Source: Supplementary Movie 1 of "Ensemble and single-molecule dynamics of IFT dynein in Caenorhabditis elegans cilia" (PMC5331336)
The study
The authors use fluorescence microscopy of labelled motors in living, anaesthetised young adult C. elegans to study IFT dynein, the retrograde (tip-to-base) motor of intraflagellar transport, in phasmid chemosensory cilia. Two kinesin-2 motors, kinesin-II and OSM-3, drive anterograde (base-to-tip) transport.

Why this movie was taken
To see dynein and a kinesin-2 motor together in double-labelled strains. Left panel: kinesin-2 motor tagged with mCherry; right panel: XBX-1::EGFP, a dynein light intermediate chain, in the same field. Both are shown in grey. The caption lists three strains (EJP211, EJP212, EJP213), apparently shown one after another: the first frame is labelled OSM-3::mCherry, the last OSM-3::mCherry kap-1 (no functional kinesin-II); a KAP-1::mCherry (kinesin-II subunit) section probably lies between, but this is not confirmed. Two-colour epifluorescence, 152 ms per frame according to the methods, played at real time. The printed clock probably restarts for each strain. Scale bar 2 µm.

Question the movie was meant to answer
How are IFT dynein and the kinesin-2 motors distributed in the cilium, how do they move relative to each other, and does this depend on kinesin-II?

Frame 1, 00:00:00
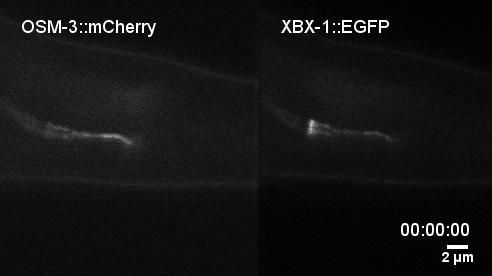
Phasmid neurons sense chemicals through cilia built and maintained by intraflagellar transport, and here two cilia, presumably the PHA and PHB pair from one side of the tail, run from adjacent bases into a shared bundle about 8 µm long. Known from other work, kinesin-II loads trains at the base and carries them through the transition zone. It then hands over gradually to OSM-3 along the proximal segment, where the axoneme has doublet microtubules, and OSM-3 alone drives trains over the distal singlets. Dynein rides outward as cargo, then powers the return, recycling kinesins and train proteins. Comparing dynein with each kinesin, and removing kinesin-II, tests how far dynein's delivery and distribution depend on each outward motor.

At this moment the two motors occupy the same cilia but with different distributions. XBX-1, reporting dynein, is concentrated in two adjoining spots at the ciliary bases, probably a pool waiting to be loaded, with weaker, uneven signal reaching almost to the tips. OSM-3 has no such basal peak and is strongest in the distal half, consistent with its role there. Fainter signal from both extends back into the dendrites. Dynein's presence far out fits ongoing delivery, but a single frame cannot show which trains are moving, or in which direction.

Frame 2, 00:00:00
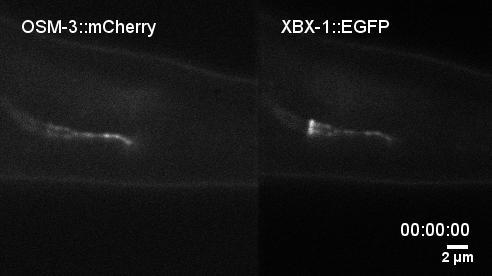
Both motors keep their overall distribution while the finer pattern along the cilia shifts slightly, as expected if individual trains move through a system whose loading and return are nearly balanced. Less than a second has passed, since the clock has not advanced. XBX-1 still peaks at the two bases, so any dynein leaving is either a small fraction of that pool or matched by dynein coming back.

Further out, dynein remains patchy along the two separate proximal segments and the shared bundle. OSM-3 is still strongest distally, where its signal now looks more broken up, with concentrations near the bend and the tip. These may be trains or groups of trains, but the differences are close to frame-to-frame flicker. In other work IFT trains travel roughly 0.5 to 1.5 µm per second, so only short displacements are expected here, and neither direction nor co-movement of the two motors can be assigned yet.

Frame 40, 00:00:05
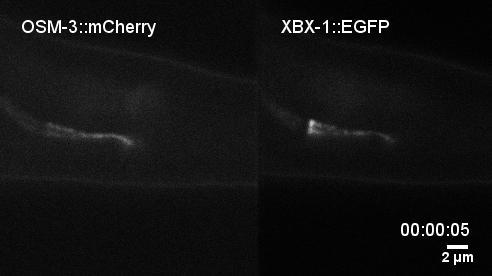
OSM-3 trains carry dynein out to the tips, turn round there and come back, so the cilia keep a steady shape as their cargo turns over. A concentration of both motors that starts in the distal bundle advances at just over 1 µm per second and reaches the tip at about 1.8 s. It stays for roughly half a second. Both motors then move inward past the bend together, about 2.5 µm between 2.3 and 4 s, at 1.5 µm per second. This is a retrograde run, presumably powered by dynein with OSM-3 riding home on the train.

A second train of OSM-3 and XBX-1 travels outward at about 1.2 µm per second, passes the returning one near 4 s and reaches the tip just before 6 s. A further XBX-1 streak heads inward from about 4.6 s. Near the bases a new train starts at about 3 s and is slower, about 0.6 µm per second, as expected while kinesin-II (not labelled here) still helps to drive it. XBX-1 stays highest at the bases and dims only about 10%.

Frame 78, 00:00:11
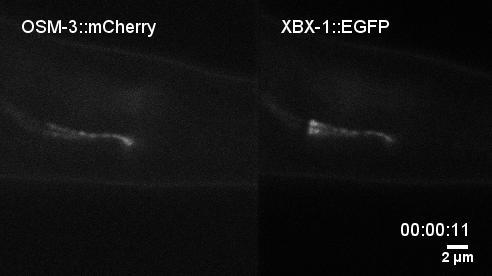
Dynein and OSM-3 travel outward together and speed up along the way, as expected if dynein rides on trains whose driving passes from kinesin-II to OSM-3. One bright train can be followed in both motors at the same place throughout: it moves at about 0.6 µm per second at 2 µm from the bases at 6 s, then at about 1.3 µm per second through the shared bundle from 8 to 10.5 s, and reaches the tip at about 11.5 s. Kinesin-II is not labelled in this animal, so its share is inferred; similar speeds are reported for dynein in wild-type amphid cilia, 0.77 then 1.30 µm per second (PMC3112216).

The train that reached the tip just before 6 s turns back: OSM-3 retreats from near the tip to mid-bundle between about 6 and 8.5 s at roughly 1.1 µm per second, with a fainter XBX-1 streak alongside.

XBX-1 is sparse behind the bright outgoing train, so trains leave the base in irregular bursts. The basal dynein pool remains but has fallen by about a fifth, through net release, bleaching or both.

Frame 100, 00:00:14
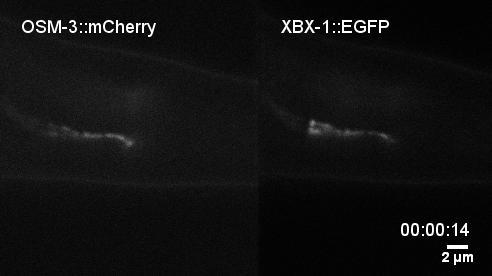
Several dynein-loaded trains now follow one another outward, so dynein delivery looks like a procession rather than isolated runs. At about 12 s XBX-1 resolves into a few spots, under 2 µm apart, along the bundle. Two of them advance through the distal bundle at about 1.2 µm per second, the range for OSM-3-driven transport in other work, and OSM-3 is concentrated at the same positions.

By 14 s XBX-1 extends more brightly into the proximal segments because newly loaded trains are moving out: one, again with OSM-3, goes from about 1.6 to 3.6 µm from the bases between 12 and 15 s at 0.7 µm per second, and another creeps out behind it more slowly. Dynein at the bases meanwhile falls to about two thirds of its starting level while the dynein within the cilia rises by about a fifth, so release probably exceeds return for now; bleaching may add to the basal loss.

The tip dims in both motors together after about 12 s, so the stronger OSM-3 signal there reflects its overall distal enrichment and not a later departure. A faint inward XBX-1 streak at about 12 to 13 s may be a return run.

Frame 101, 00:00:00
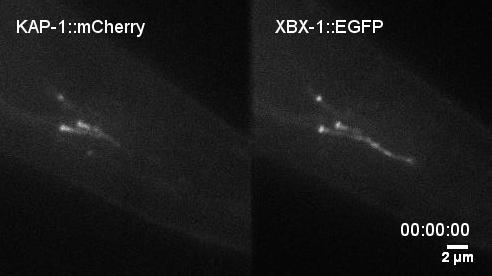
A different animal, now carrying KAP-1::mCherry, shows that kinesin-II works in only the first part of the route that dynein travels. The clock has restarted, so this is a change of strain and not a rearrangement of the earlier cilia. KAP-1, reporting kinesin-II, is strongest at the two ciliary bases, continues along the proximal segments, and fades roughly 4 to 6 µm out. XBX-1 shares those basal peaks but continues, beaded, to the tips about 8 to 9 µm from the bases.

This complements OSM-3's distal enrichment and fits the handover model: kinesin-II probably brings dynein-carrying trains in, then detaches and is recycled, while OSM-3 takes them onward. A lone frame cannot show that exchange or any direction of travel.

A third spot containing both motors, with a faint extension toward the pair, is probably the base of another phasmid cilium, mostly out of focus.

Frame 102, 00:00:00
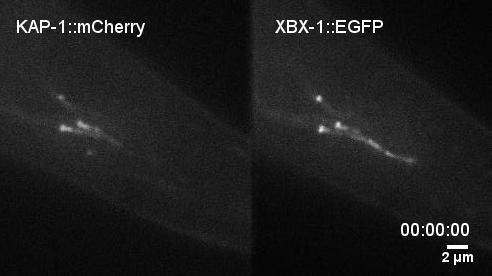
Kinesin-II and dynein keep their separate territories over this interval of less than a second, so the difference in their reach is not a momentary accident of one train's position. KAP-1 still peaks at the paired bases and fades partway along the shared bundle, while XBX-1 remains strong at the bases and continues to the tips. This fits kinesin-II leaving trains gradually along the proximal part and OSM-3 carrying dynein the rest of the way, although OSM-3 is not labelled in this animal.

Along the distal bundle, XBX-1 is regrouped slightly: the mid-bundle concentration looks longer and more distinct from the next spot outward, while that spot and the tip signal stay nearly in place. Trains merging or passing in opposite directions could do this, but the change is close to frame-to-frame flicker, so no run or direction can be assigned. The steady basal peaks give no sign of a large release of dynein or kinesin-II.

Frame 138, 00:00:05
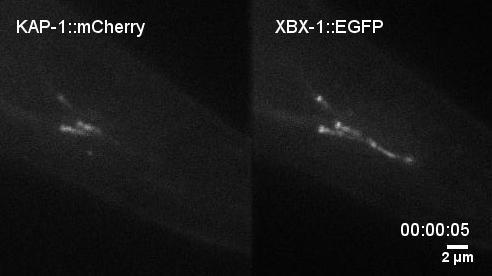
Kinesin-II and dynein leave the bases together, then dynein goes on without it, as expected if OSM-3, unlabelled here, takes over the trains. KAP-1 and XBX-1 concentrations move outward in step over the first 3 µm at about 0.6 to 0.8 µm per second. Further out the XBX-1 trains run faster, about 1.2 µm per second, including one that nears the tip during the first second or so, while KAP-1 fades with distance until it barely follows them. So kinesin-II drops off over several micrometres and not at one point.

Dynein also comes back: an XBX-1 streak moves inward from near the tip to about 2 µm from the bases between 1.7 and 5 s, at about 1.6 µm per second, crossing the outgoing trains. The bright place in mid-bundle at 3 to 4 s is where these runs cross and where the two cilia converge, so part of it is probably overlap.

KAP-1 dims overall, which bleaching of mCherry probably explains in part. Dynein persists at the bases, so its pool is not visibly exhausted.

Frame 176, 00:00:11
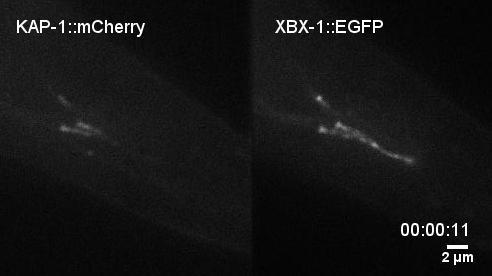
Dynein leaves the bases with kinesin-II and finishes the journey without it, again leaving OSM-3 (not labelled here) as the likely distal motor. Two trains carrying both KAP-1 and XBX-1 set out at about 5.5 and 6.5 s and cover the first 2 µm at about 0.6 µm per second. In the distal cilium, at 7 to 8 s an XBX-1 streak in the mid-bundle is separated from the tip by a clear gap. The streak and gap then move outward at about 1.1 to 1.2 µm per second, so that by 10 s a compact spot lies just short of the tip and by 11 s dynein runs into it, with a new mid-bundle spot behind. Trains therefore roughly double their speed between the bases and the tip.

The tip never becomes much brighter, so departures presumably balance arrivals; a short inward XBX-1 streak near 6 s fits this, but no other return run is clear.

KAP-1 at the bases has dimmed by nearly half and basal XBX-1 by about a third, while XBX-1 along the cilia is almost unchanged. Bleaching probably accounts for much of the KAP-1 loss.

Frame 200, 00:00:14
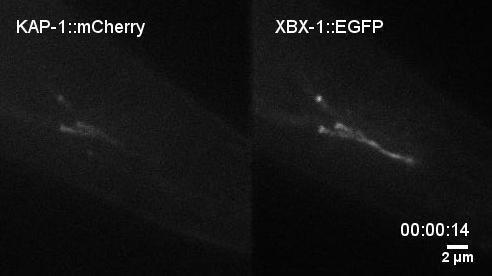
Dynein now reaches the distal cilium in closely spaced trains that alternately separate and blur together, so supply to the tips is nearly continuous. The mid-bundle XBX-1 spot seen at 11 s soon gives way to a smoother streak. At about 13 s two concentrations roughly 2 µm apart stand out, divided by a dim gap. The inner one moves outward by more than 1 µm in the next second, a speed of about 1.2 µm per second, which fits transport by OSM-3. Trains in the two bundled cilia, or returning dynein, could help fill the gap; no return run is clear in this interval.

Closer in, another train carrying both KAP-1 and XBX-1 moves over the first 2 µm from the bases between 11 and 13.5 s at about 0.6 µm per second. The faint KAP-1 extension into the shared bundle is slightly clearer by 14 s, reaching about 4 to 6 µm from the bases. Some kinesin-II probably rides this far before detaching, so its distal limit looks gradual rather than sharp, as expected for a progressive handover. Dynein's basal pools and tip signal change little in this interval.

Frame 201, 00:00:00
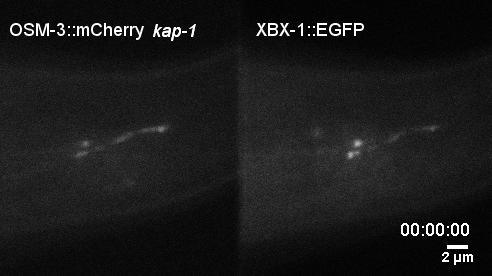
A third animal, lacking functional kinesin-II, still carries dynein to its ciliary tips, so OSM-3 alone can apparently sustain delivery along the whole route. Strain and clock have both changed, so nothing here was rearranged from the KAP-1 cilia. XBX-1 reaches the tip roughly 8 to 9 µm from the bases, about the length seen with kinesin-II present; other work likewise finds near-normal length in kap-1 cilia (PMC11043347).

The arrangement at the base differs, however. OSM-3 now forms distinct spots at both bases, absent in the first strain, as expected if it must bring trains in itself: in kap-1 mutants OSM-3 pauses at the base for about 0.4 to 0.8 s, against 0.1 s or less in wild type (PMC11043347). Dynein's basal pools are compact spots, but the split of dynein between base and cilium is close to that of the first animal, so this view gives no sign that dynein enters poorly. Both motors are sparse just beyond the bases, while OSM-3 is strong from mid-cilium to tip. That sparse stretch could be a momentary gap between trains, and one frame shows no movement.

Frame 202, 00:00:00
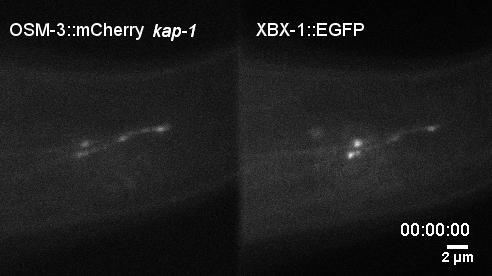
Without kinesin-II, the cilia keep the same arrangement over this sub-second step: dynein stays pooled at the bases and OSM-3 carries on from mid-cilium to the tip. Mid-cilium OSM-3 condenses from a streak into a more compact spot about 3.5 to 4.5 µm from the two bases. XBX-1 has a weaker patch at the matching place, as expected if dynein and OSM-3 share a train there. The patch does not clearly advance, and XBX-1 near the tip barely shifts, too little to call a run in either direction.

Both motors remain sparse just beyond the bases, which a gap between trains could explain. A small XBX-1 spot about 0.7 µm along the cilium from one base persists, and OSM-3 extends from the same base to the same place. That is where a newly loaded train would be crossing or waiting at the transition zone, though this is a guess since no marker shows that boundary.

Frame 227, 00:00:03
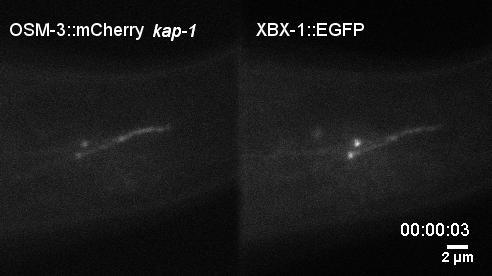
OSM-3 alone carries dynein-loaded trains from the bases to the ciliary tips, and it is fast from the start. The small XBX-1 spot beside one base proves to be a train: with OSM-3 at the same place, it detaches within about half a second and runs outward at about 1.4 µm per second, reaching more than 5 µm by 3 s. A second train follows from about 1.4 s at a similar speed. With kinesin-II present, trains in the other two animals covered the first 2 µm at only about 0.6 to 0.8 µm per second. Likewise, in amphid cilia dynein's middle-segment speed rises from 0.77 to 1.18 µm per second without kinesin-II (PMC3112216). Further out, the mid-cilium patch of both motors reaches the distal stretch by about 2 s at roughly 1.5 µm per second.

Dynein also returns: an XBX-1 streak moves inward through the outer half of the cilium at about 2 µm per second between 1.2 and 2.5 s. By 3 s dynein runs nearly continuously to the tip, so the earlier sparseness was a gap between trains. Basal pools dim by roughly a tenth, from release, bleaching or both.

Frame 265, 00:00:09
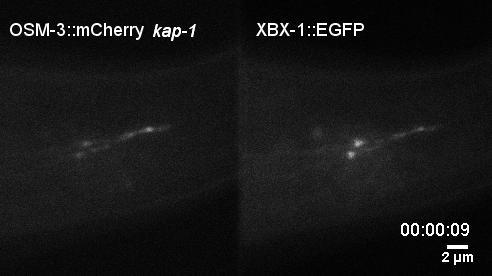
OSM-3 keeps sending dynein out in intermittent pulses without kinesin-II, and both motors come back together from the tip. A train leaves one base between about 5 and 6 s, when both motors brighten and elongate there, and moves outward at about 1.6 µm per second with OSM-3 and XBX-1 at the same place each moment. It is the bright spot about 2 to 2.5 µm short of the tip at 9 s, and a looser group of trains follows it. Between the pulses the middle of the cilium is left sparse.

Trains released earlier reach the distal end at about 5 to 6 s. Dynein and OSM-3 then linger near the tip until almost 8 s, and from about 8 s a concentration of both moves inward at about 2 µm per second, passing the outgoing bright train near 9 s. This explains why dynein near the tip is weaker by 9 s: it has left on a retrograde run, taking OSM-3 with it. Both basal pools persist. The gaps fit bursty release, but they cannot show whether entry is less efficient than with kinesin-II.

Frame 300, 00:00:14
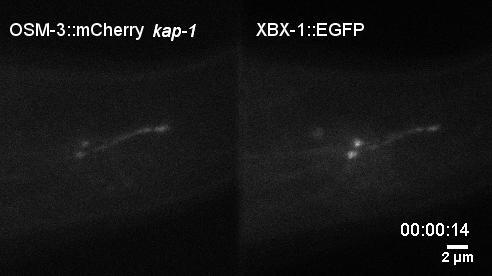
OSM-3, without kinesin-II, keeps supplying dynein from base to tip while dynein returns by its own runs. A train of both motors just beyond one base at about 11 s moves steadily outward at about 1.4 µm per second and is in the outer half of the cilium by 14 s; another XBX-1 spot, in mid-cilium at 11.6 s, advances ahead of it into the distal streak.

In the opposite direction an XBX-1 streak crosses these trains, moving from the distal cilium almost to the base between about 11 and 13 s at roughly 2.3 µm per second. OSM-3 shows no clear matching streak there, so it may have left the train or be too dim to follow.

At about 13 s one basal pool elongates in both motors, and a spot of each then moves off into the cilium. This supports loading by OSM-3 itself, although dynein arriving at that moment probably adds to the XBX-1 signal.

By 14 s both motors concentrate at matching places at the tip. Basal dynein has fallen by about a fifth since the start, at least partly through bleaching. Kinesin-II is therefore dispensable for dynein reaching the tip and coming back; whether it makes entry more efficient needs quantification across many cilia.

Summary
Phasmid neurons supply their cilia with dynein by loading it onto kinesin-driven trains, and dynein then powers the return. In the first animal XBX-1 peaked at the bases and OSM-3 distally. Trains carried both motors outward together, speeding up from about 0.5 to 1.3 µm per second, and both turned at the tip and came back (2 to 4 s).

In the KAP-1 animal, kinesin-II and dynein left the bases together at about 0.6 to 0.8 µm per second; KAP-1 faded 4 to 6 µm out while dynein ran on to the tips at about 1.2, and dynein returned at about 1.6 (2 to 5 s). In the kap-1 animal, OSM-3 and dynein reached 1.2 to 1.6 µm per second within about 1.5 µm of the base, and dynein still returned, at about 2 µm per second (1 to 2.5, 8 to 10 and 11 to 13 s). Basal dynein fell by about a fifth to two fifths in all three animals while ciliary dynein held steady or rose.

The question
Largely, for these three animals. Distribution: dynein spans base to tip with a basal peak, OSM-3 is strongest distally, and kinesin-II is mainly proximal. Relative movement: dynein travels outward at the same place and moment as OSM-3 along the whole cilium, with and without kinesin-II, and as kinesin-II over the first few micrometres; OSM-3 also accompanies some returns. Dependence on kinesin-II: it is not needed for delivery or return, but without it trains are about twice as fast near the base and OSM-3 gains basal spots. Dynein speeds in amphid cilia change the same way, 0.77 to 1.18 µm per second (PMC3112216). Train size and frequency, and entry efficiency, remain open: there is one animal per strain, two cilia overlap in each, and both labels bleach.

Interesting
OSM-3 forms spots at both bases only without kinesin-II, at 0 and still at 14 s. OSM-3 probably waits there because it must bring trains in itself; single-molecule work finds longer OSM-3 pauses at the base in kap-1 mutants (PMC11043347). Confidence is moderate to good. A kap-1 rescue and photobleaching recovery at the base would test this.

In the first animal, basal dynein falls by about a third while ciliary dynein rises by about a fifth, with several trains leaving after 11 s. Release may outrun return for several seconds, so balance would hold only over longer times. Confidence is low to moderate, since bleaching or focus could lower the basal signal. Longer recordings at low light, or photoactivated basal dynein, would separate these.

OSM-3 returns with dynein from the tip (2 to 4 s in the first animal, 8 to 10 s without kinesin-II), and both leave the tip together, so at least some OSM-3 is carried home and not simply released to diffuse. Yet the clear dynein return at 11 to 13 s without kinesin-II has no matching OSM-3 streak. Confidence is good for the shared runs and low for the exception, because mCherry has dimmed by then. Two-colour single-molecule tracking would test it.

